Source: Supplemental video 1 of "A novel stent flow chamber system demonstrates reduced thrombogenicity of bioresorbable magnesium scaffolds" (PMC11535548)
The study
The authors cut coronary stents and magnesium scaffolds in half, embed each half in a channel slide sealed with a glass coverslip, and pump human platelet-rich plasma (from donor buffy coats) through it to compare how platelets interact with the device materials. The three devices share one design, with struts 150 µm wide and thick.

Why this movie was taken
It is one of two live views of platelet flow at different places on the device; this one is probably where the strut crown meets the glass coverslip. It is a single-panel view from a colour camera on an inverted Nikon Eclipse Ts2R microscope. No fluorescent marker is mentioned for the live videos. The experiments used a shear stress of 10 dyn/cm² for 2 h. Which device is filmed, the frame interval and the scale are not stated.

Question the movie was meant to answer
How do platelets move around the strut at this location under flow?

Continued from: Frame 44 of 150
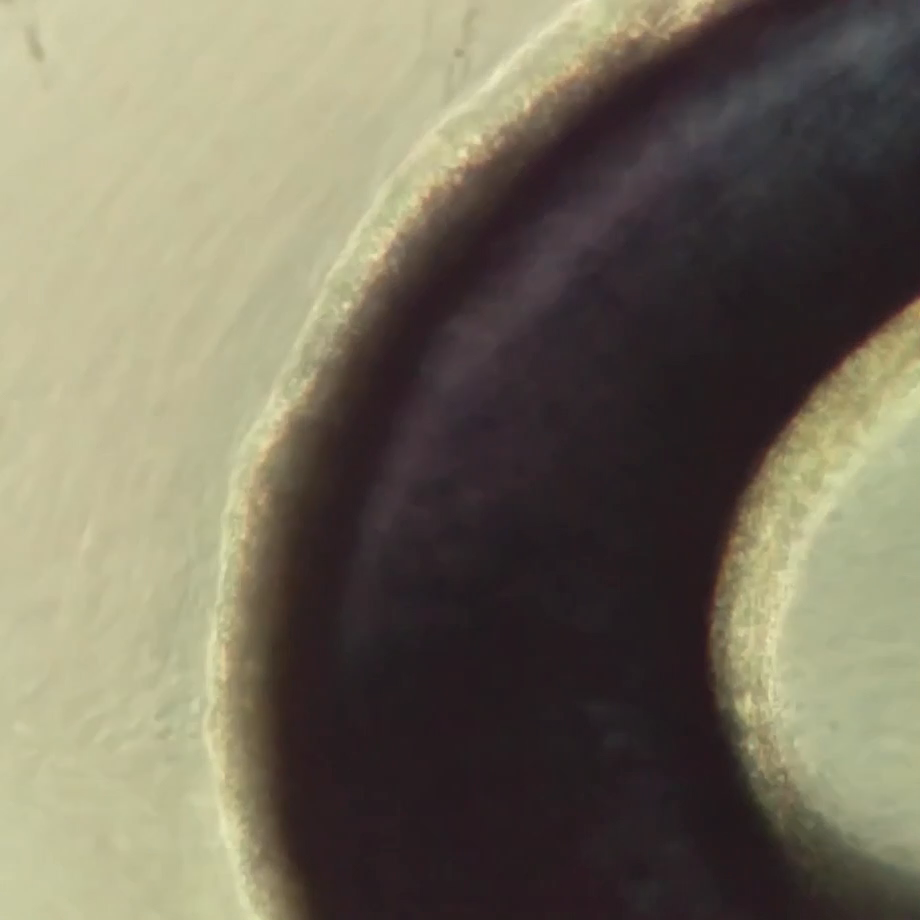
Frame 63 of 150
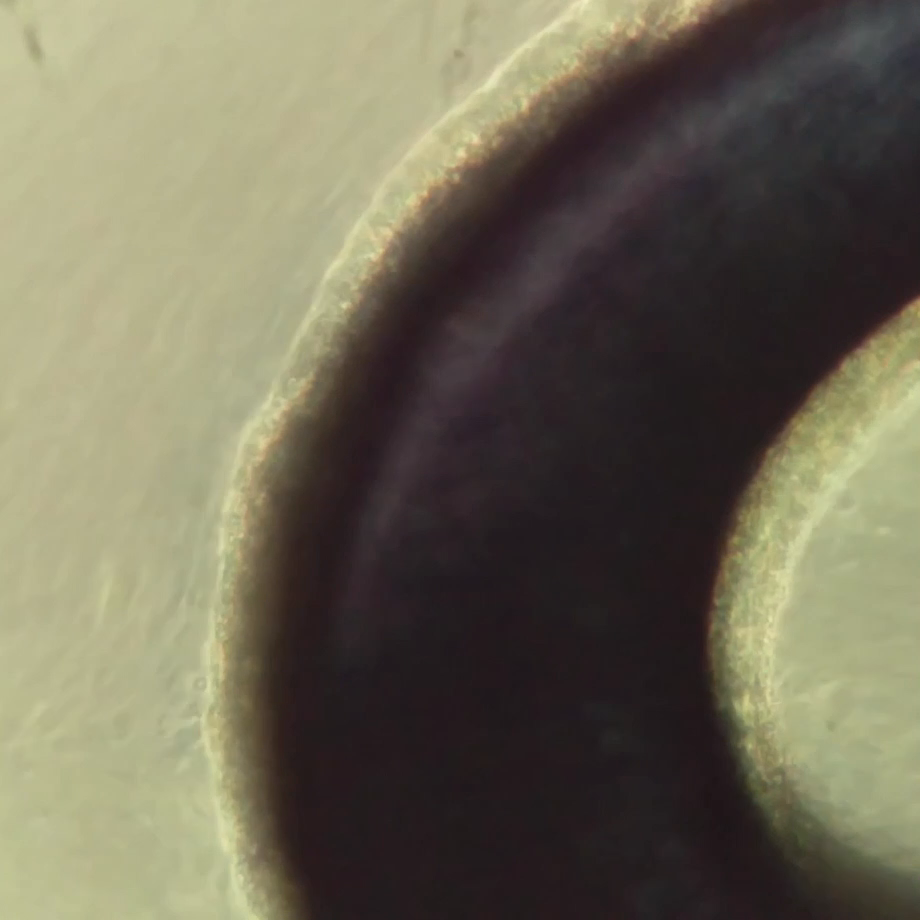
Platelets keep passing the crown, and those beside the outermost bend slow close to the wall before being replaced. Small, compact bodies touch or nearly touch the rim there at several moments, but their arrangement changes. One dark body hardly shifts for a frame, then cannot be held in view, and a later cluster gives way to curved texture. This favours brief contacts or near-wall passage over firm integrin-mediated arrest. A tiny round body now lies against the rim just short of the bend; it has probably slid about 4 µm along the wall since the previous frame, if the strut is 150 µm wide here, so it is not firmly tethered.

Farther out, streaks run steeply, nearly along the wall, beside the upper bend and more outward lower down. Texture level with the bend drifts straight away from the strut by about 4 µm per frame, supporting slow departure of plasma from the wall there.

In the concavity, small bodies come and go while the fixed dark speck keeps its place. Neither rim thickens, so any capture remains below what this view can detect.

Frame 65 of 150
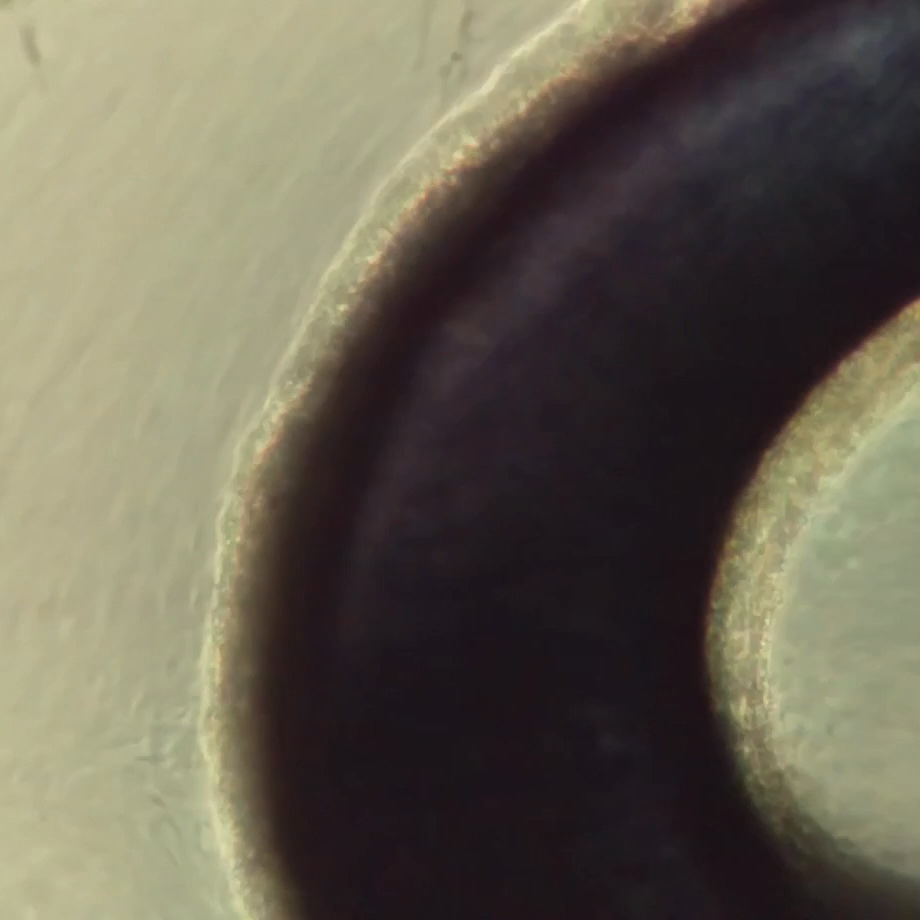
Platelets keep exchanging on both faces of the crown, and the tiny round body at the rim moves on. It slides about another 5 µm along the wall toward the outermost bend in one frame, then is no longer distinct; a few short dark bodies now lie slightly farther out and downstream. Slow travel along the wall, not stable tethering, fits this best.

In the concavity, one small bright body can be followed obliquely toward the inner wall. If the strut is 150 µm wide here, it moves roughly 7 µm per frame, about half the last steps of the body tracked outside. It agrees with the earlier drift toward this wall, so plasma in this part of the recess approaches the wall and must turn aside or rise over the strut. The body's depth is unknown, so its speed need not be that of the plasma at the wall. The recess's dark speck holds its place throughout.

Shoulder streaks lengthen again along the strut, and neither rim gains an aggregate.

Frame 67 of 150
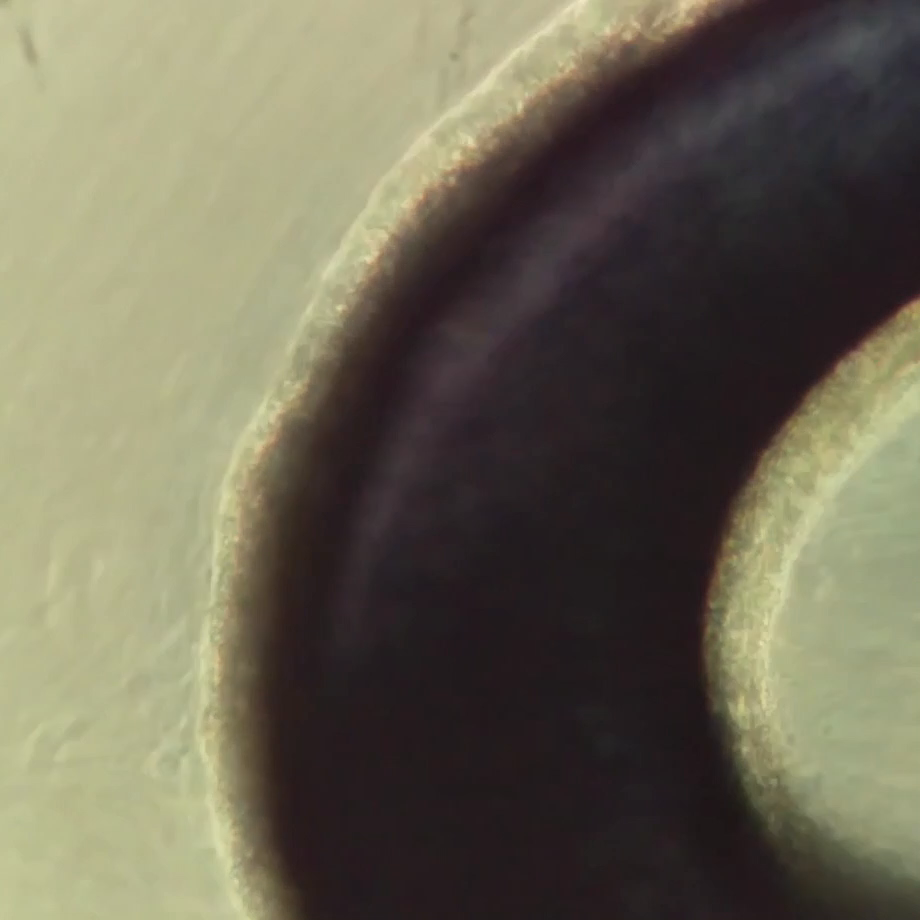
Platelets keep streaming past the crown, and different ones now occupy the near-wall zone at the outermost bend. The short dark bodies there are gone, replaced by curved, compact outlines and one rounded body close to the rim. None can be matched across the interval, so this is again exchange rather than demonstrated arrest; the rounded body may be only passing. Along the shoulder, the long streaks persist for a frame and then fade. As image tone shifts at the same moment, faster flow or fewer platelets cannot be inferred.

In the concavity, the bright body takes two more oblique steps of about 6–7 µm toward the inner wall, if the strut is 150 µm wide here, growing fainter against crosswise streaks. Its steady pace and course support carriage by inward-flowing plasma and give no sign of arrest, though it may be changing depth. The fixed dark speck keeps its place and recruits no visible neighbours, and neither rim thickens.

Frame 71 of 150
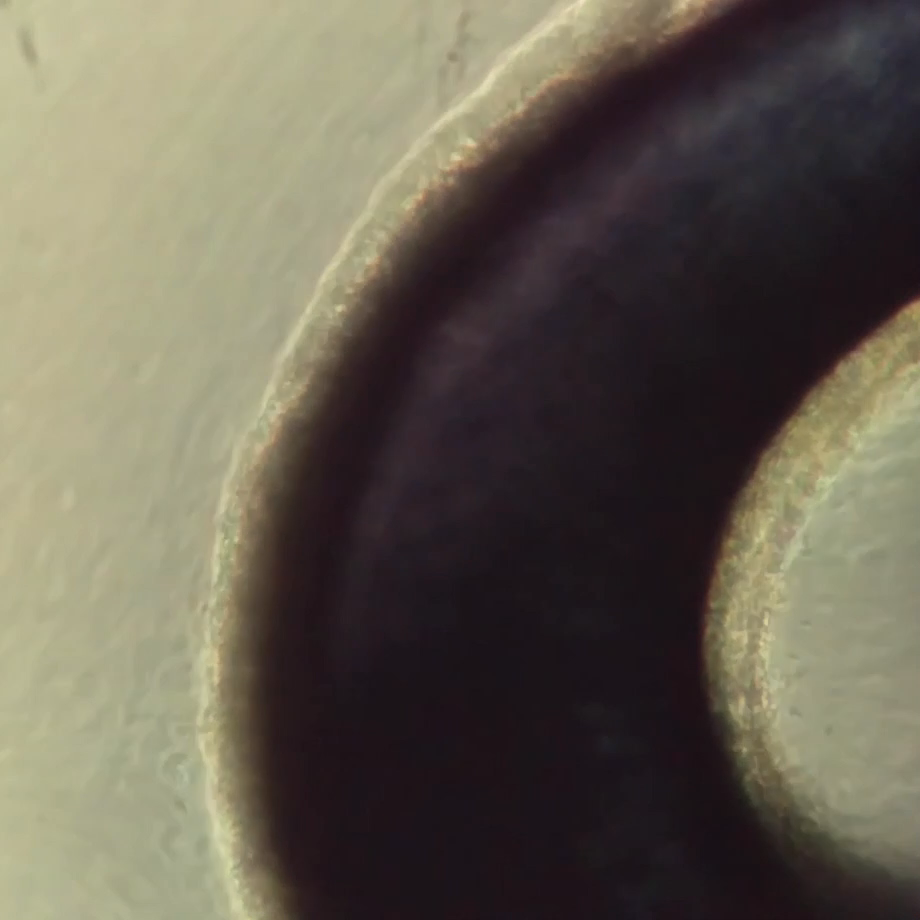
The small dark speck in the concavity again behaves like something attached. It keeps its place throughout this interval, as it has since the clip began, while the crosswise texture around it is continually rearranged. About 3 µm across if the strut is 150 µm wide here, it could be a single platelet held through adsorbed protein, or debris, and its depth is unknown. No cluster grows on it, so any activation there is not visibly recruiting neighbours. Other dark specks appear nearer the inner rim only in the last frame, too briefly to call capture.

Outside, compact, rounded outlines keep reappearing near the same part of the outermost bend. Their arrangement changes and they fade at least once, so slow near-wall plasma probably holds successive platelets there, although one loosely tethered clump cannot be excluded. Streaks along the shoulder sharpen briefly beside the strut, then fade, as plasma continues past it. Neither rim thickens.

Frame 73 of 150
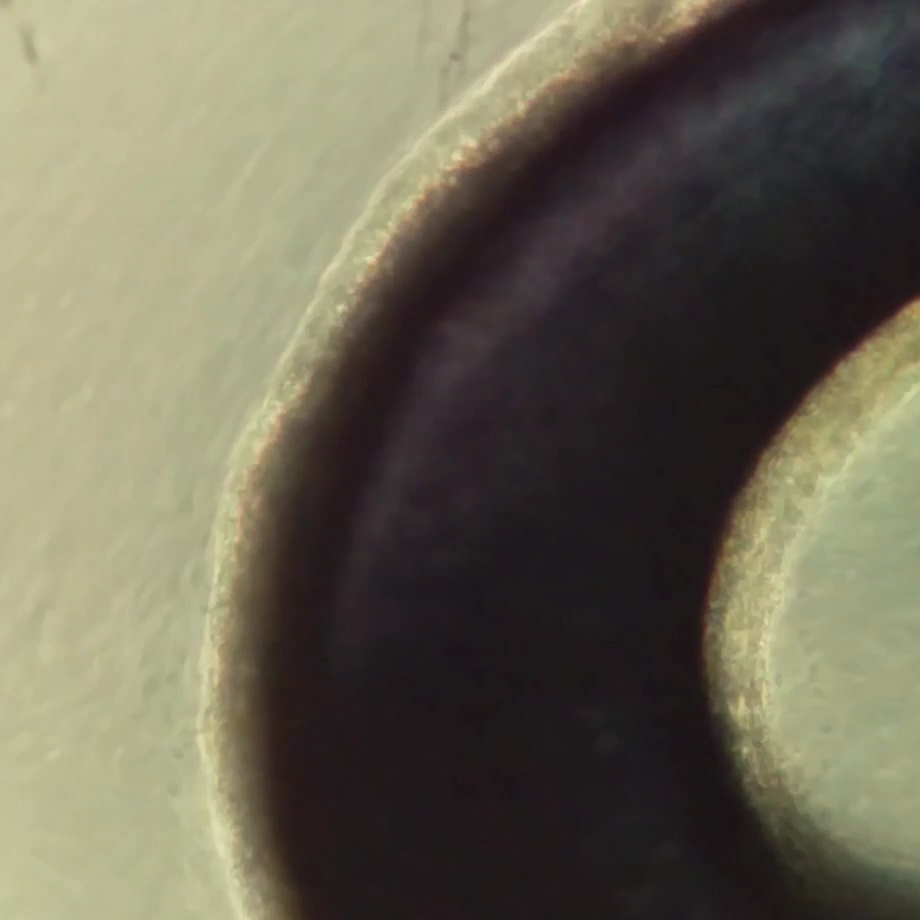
Platelets at the outermost bend are swept on again rather than held. The compact, curved outlines that kept reappearing beside the rim have dispersed by the end of the interval, leaving mostly fine texture and a small dark mark against the wall. This weakens the idea of one loosely tethered clump there and favours successive platelets passing through slow near-wall plasma. A small, very bright body appears just outside the bend for one frame; a fainter one slightly farther from the strut may be the same cell or clump carried outward, but a single possible step is weak evidence for direction.

In the concavity, the dark body that seemed attached is lost briefly against crosswise streaks, then is visible again at the same place. That supports attachment, with the gap probably due to low contrast. The specks nearer the inner rim are mostly lost, so they do not show recruitment. Long streaks along the shoulder show continued passage, and neither rim thickens.

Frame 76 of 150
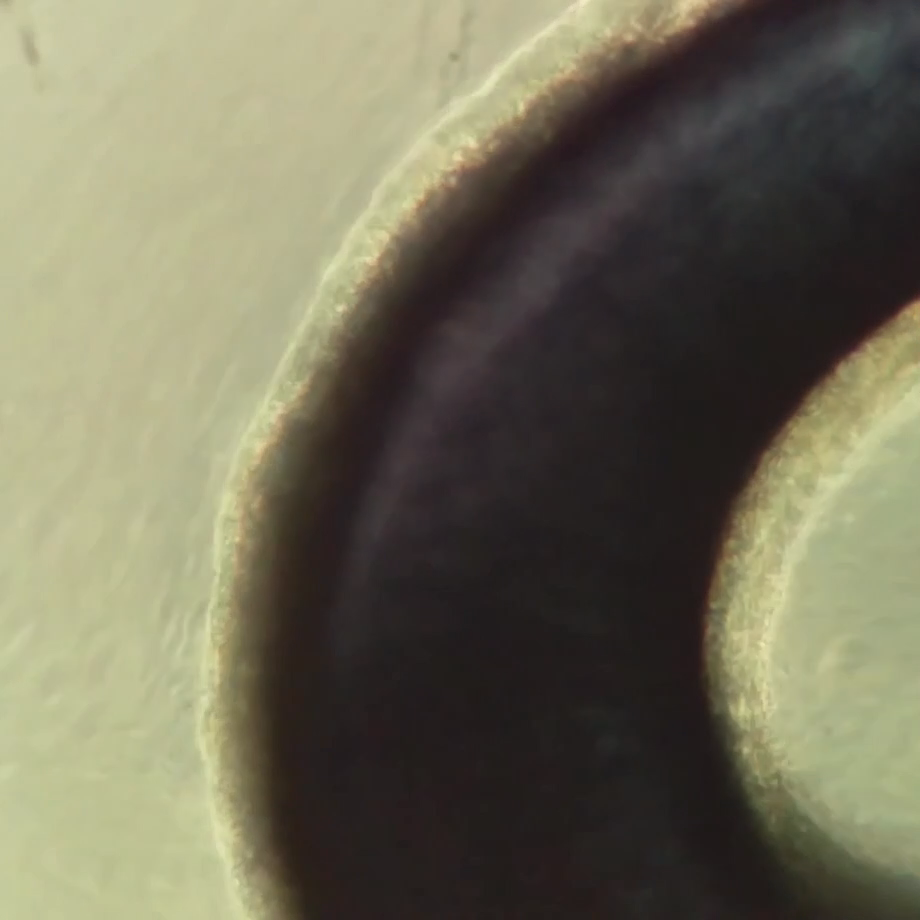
Platelets are still exchanging on both faces of the crown, and nothing is visibly retained. In the concavity, several small dark bodies appear beside the inner wall, but their arrangement changes at each step and none can be followed throughout. The fixed speck fades into the background for one frame, then is present again at the same place, so it has not detached. Taken over this and the preceding few intervals, the crosswise streaks deeper in the recess advance toward the inner wall by roughly 20 µm per frame, if the strut is 150 µm wide here. The recess is therefore flushed about as briskly as the outer shoulder, and the bright body followed earlier was slower than this stream. A diffuse bright body, roughly 10 µm long, now lies farther from the wall. That is too large for one platelet in focus, so it may be a small passing clump, an out-of-focus cell or overlapping platelets.

At the outermost bend, fine texture gives way to short, steep streaks just off the wall, probably successive platelets turning with the plasma there. Shoulder streaks fade as image tone shifts, so slower flow is not shown. Neither rim thickens.

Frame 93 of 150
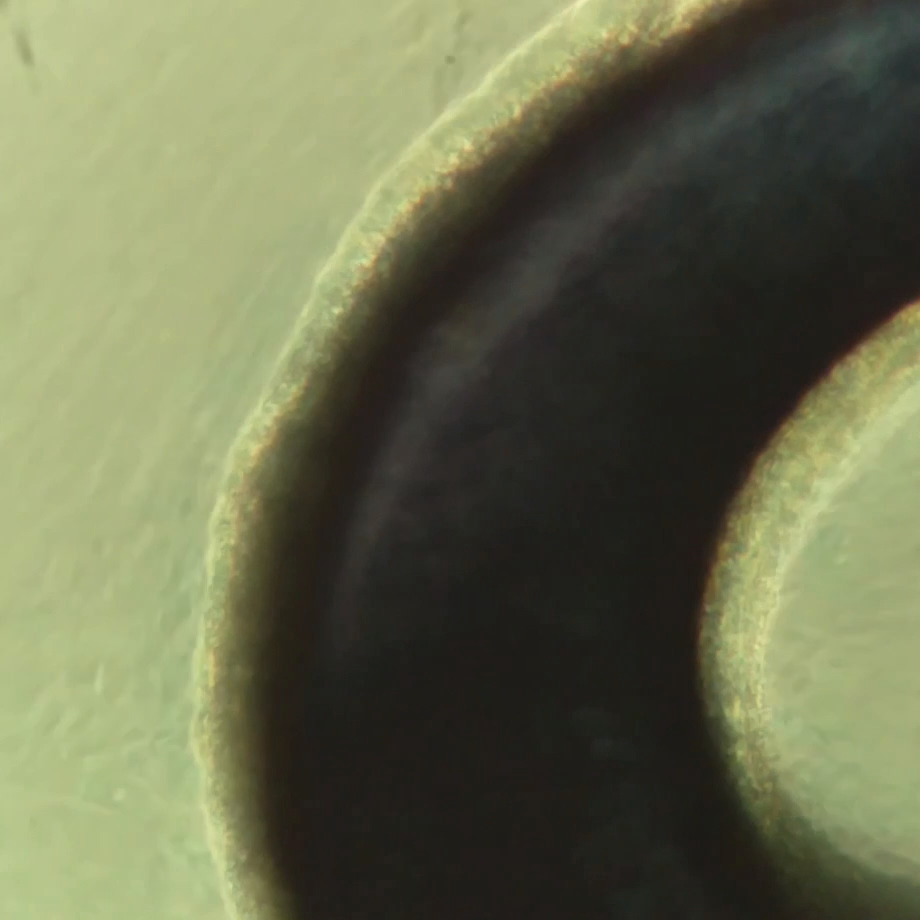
Plasma leaves the crown at the outermost bend and takes platelets with it, so near-wall cells there are replaced before any deposit forms. Late in the interval a rounded bright body just off the bend can be followed for several frames; it moves almost straight away from the wall by about 5 µm per frame, if the strut is 150 µm wide here. This is the clearest sign yet that plasma departs at the bend. Small dark marks appear against or just off the wall at several moments, but their spacing changes, so brief passage or short-lived tethering both remain possible. By the end an elongated bright body lies farther out as well; both look larger than a single in-focus platelet and may be small clumps or cells slightly out of focus.

In the concavity, the diffuse bright body is gone, and a smaller one, about 4 µm across, enters and moves steadily and obliquely toward the inner wall by about 4.5 µm per frame. The fixed dark speck keeps its place. Streaks still follow the shoulder, and neither rim gains a visible aggregate, so continued delivery is not producing detectable thrombus growth.

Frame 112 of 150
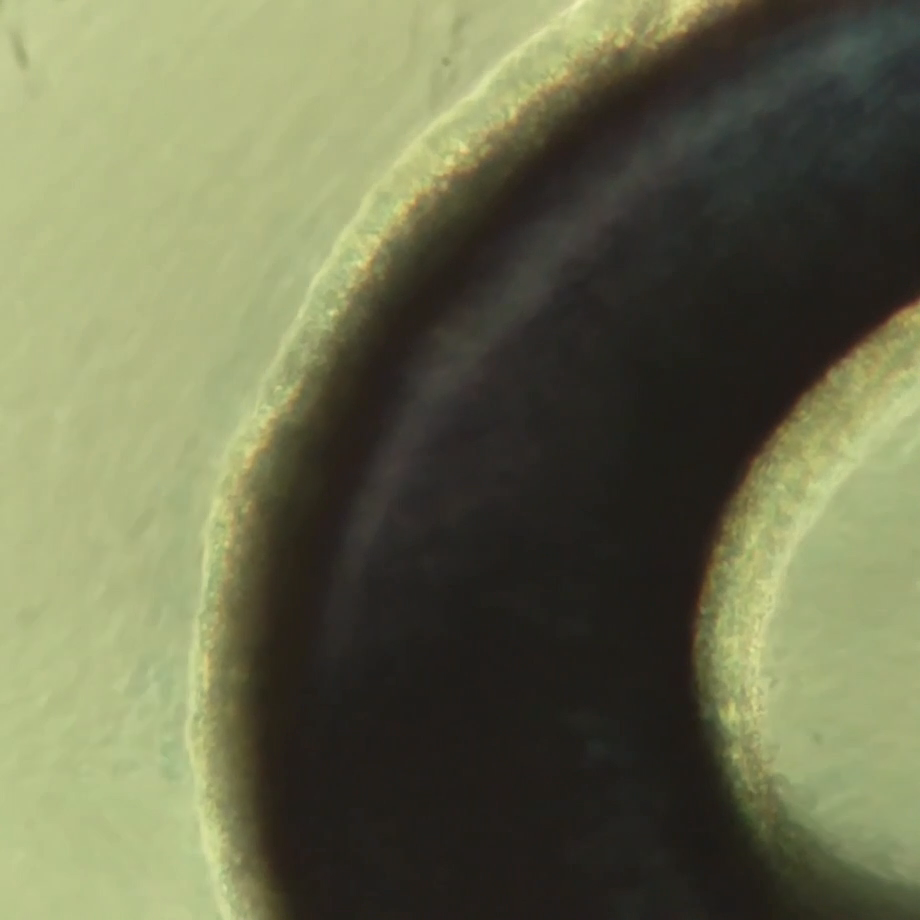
Plasma from both arms of the crown now clearly converges on the outermost bend, which explains why platelets gather there and then disperse. Texture on the shoulder runs toward the bend by about 11 µm per frame, slowing to about 4 µm beside it, while texture on the other arm runs the opposite way toward the same point; level with the bend, it drifts straight off the wall. These rates assume a 150 µm strut. The rounded bright body takes another step outward before it is lost. Short, slanted bodies then appear just off the wall and fade, and later compact, rounded outlines lie almost against it before only faint texture remains. Weak, reversible contacts with adsorbed protein could contribute, but converging slow flow alone could explain the recurrence.

In the concavity, the small bright body continues its oblique course toward the inner wall for a few frames, then is lost close to it. Faint streaks and small bodies keep changing around the fixed dark speck, which keeps its place. The strut and the fixed specks outside it shift together, so the rim's slight displacement is not platelet growth, and neither rim gains a visible aggregate.

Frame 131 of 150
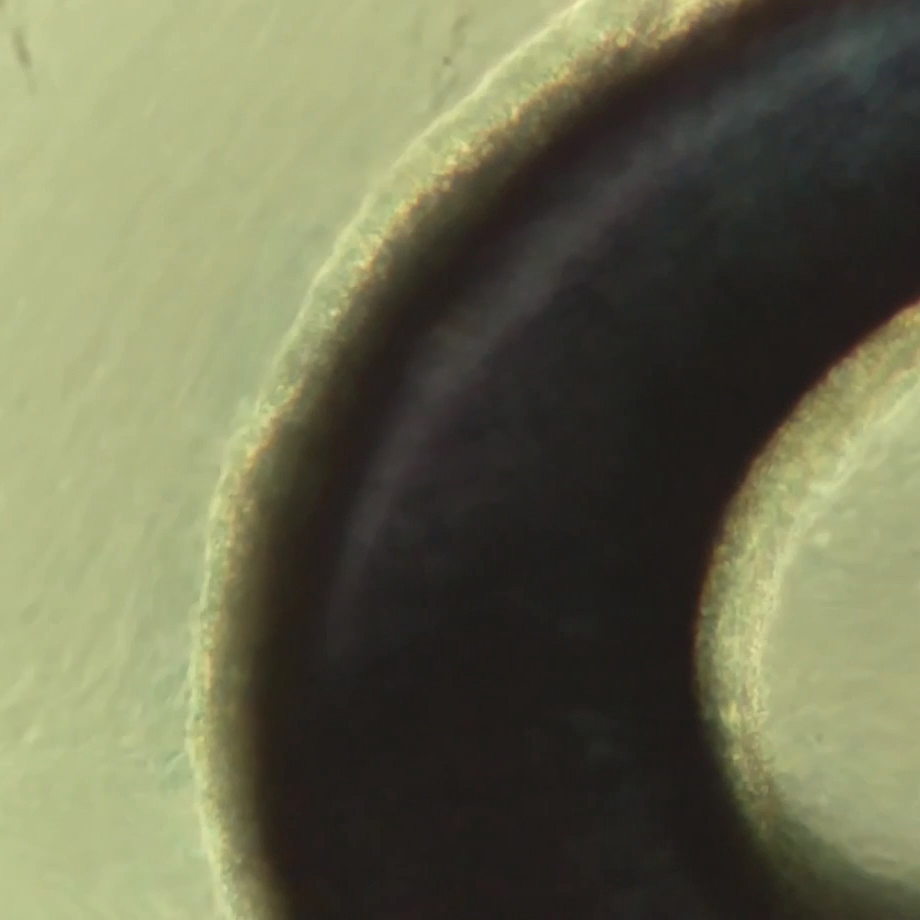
The platelet stream probably falters once, about a third of the way into this interval, and then resumes. For one frame the streaks give way to compact bodies on both sides of the crown; in the concavity about 17 dark, platelet-sized bodies are distinct at once, against a handful or fewer before and afterward. Image brightness does not change, so motion blur has probably shortened because the plasma slowed, perhaps through a pump interruption, although a focus jump could add to it. In the next two frames the shoulder streaks are turned by roughly 15°, then regain their usual angle. The bodies do not stay, so the pause leaves no visible deposit.

Later another bright body enters the recess and approaches the inner wall obliquely. If the strut is 150 µm wide here, it is roughly 5 µm across and moves about 5–6 µm per frame, close to the earlier inward tracks. It is probably a small clump or a larger cell.

The fixed dark speck keeps its place, and nothing gathers around it. At the outermost bend, small dark bodies recur almost against the rim, but their shapes and spacing change. That fits slow exchange or loose tethering better than firm arrest. Streaks follow the shoulder again, and neither rim thickens.

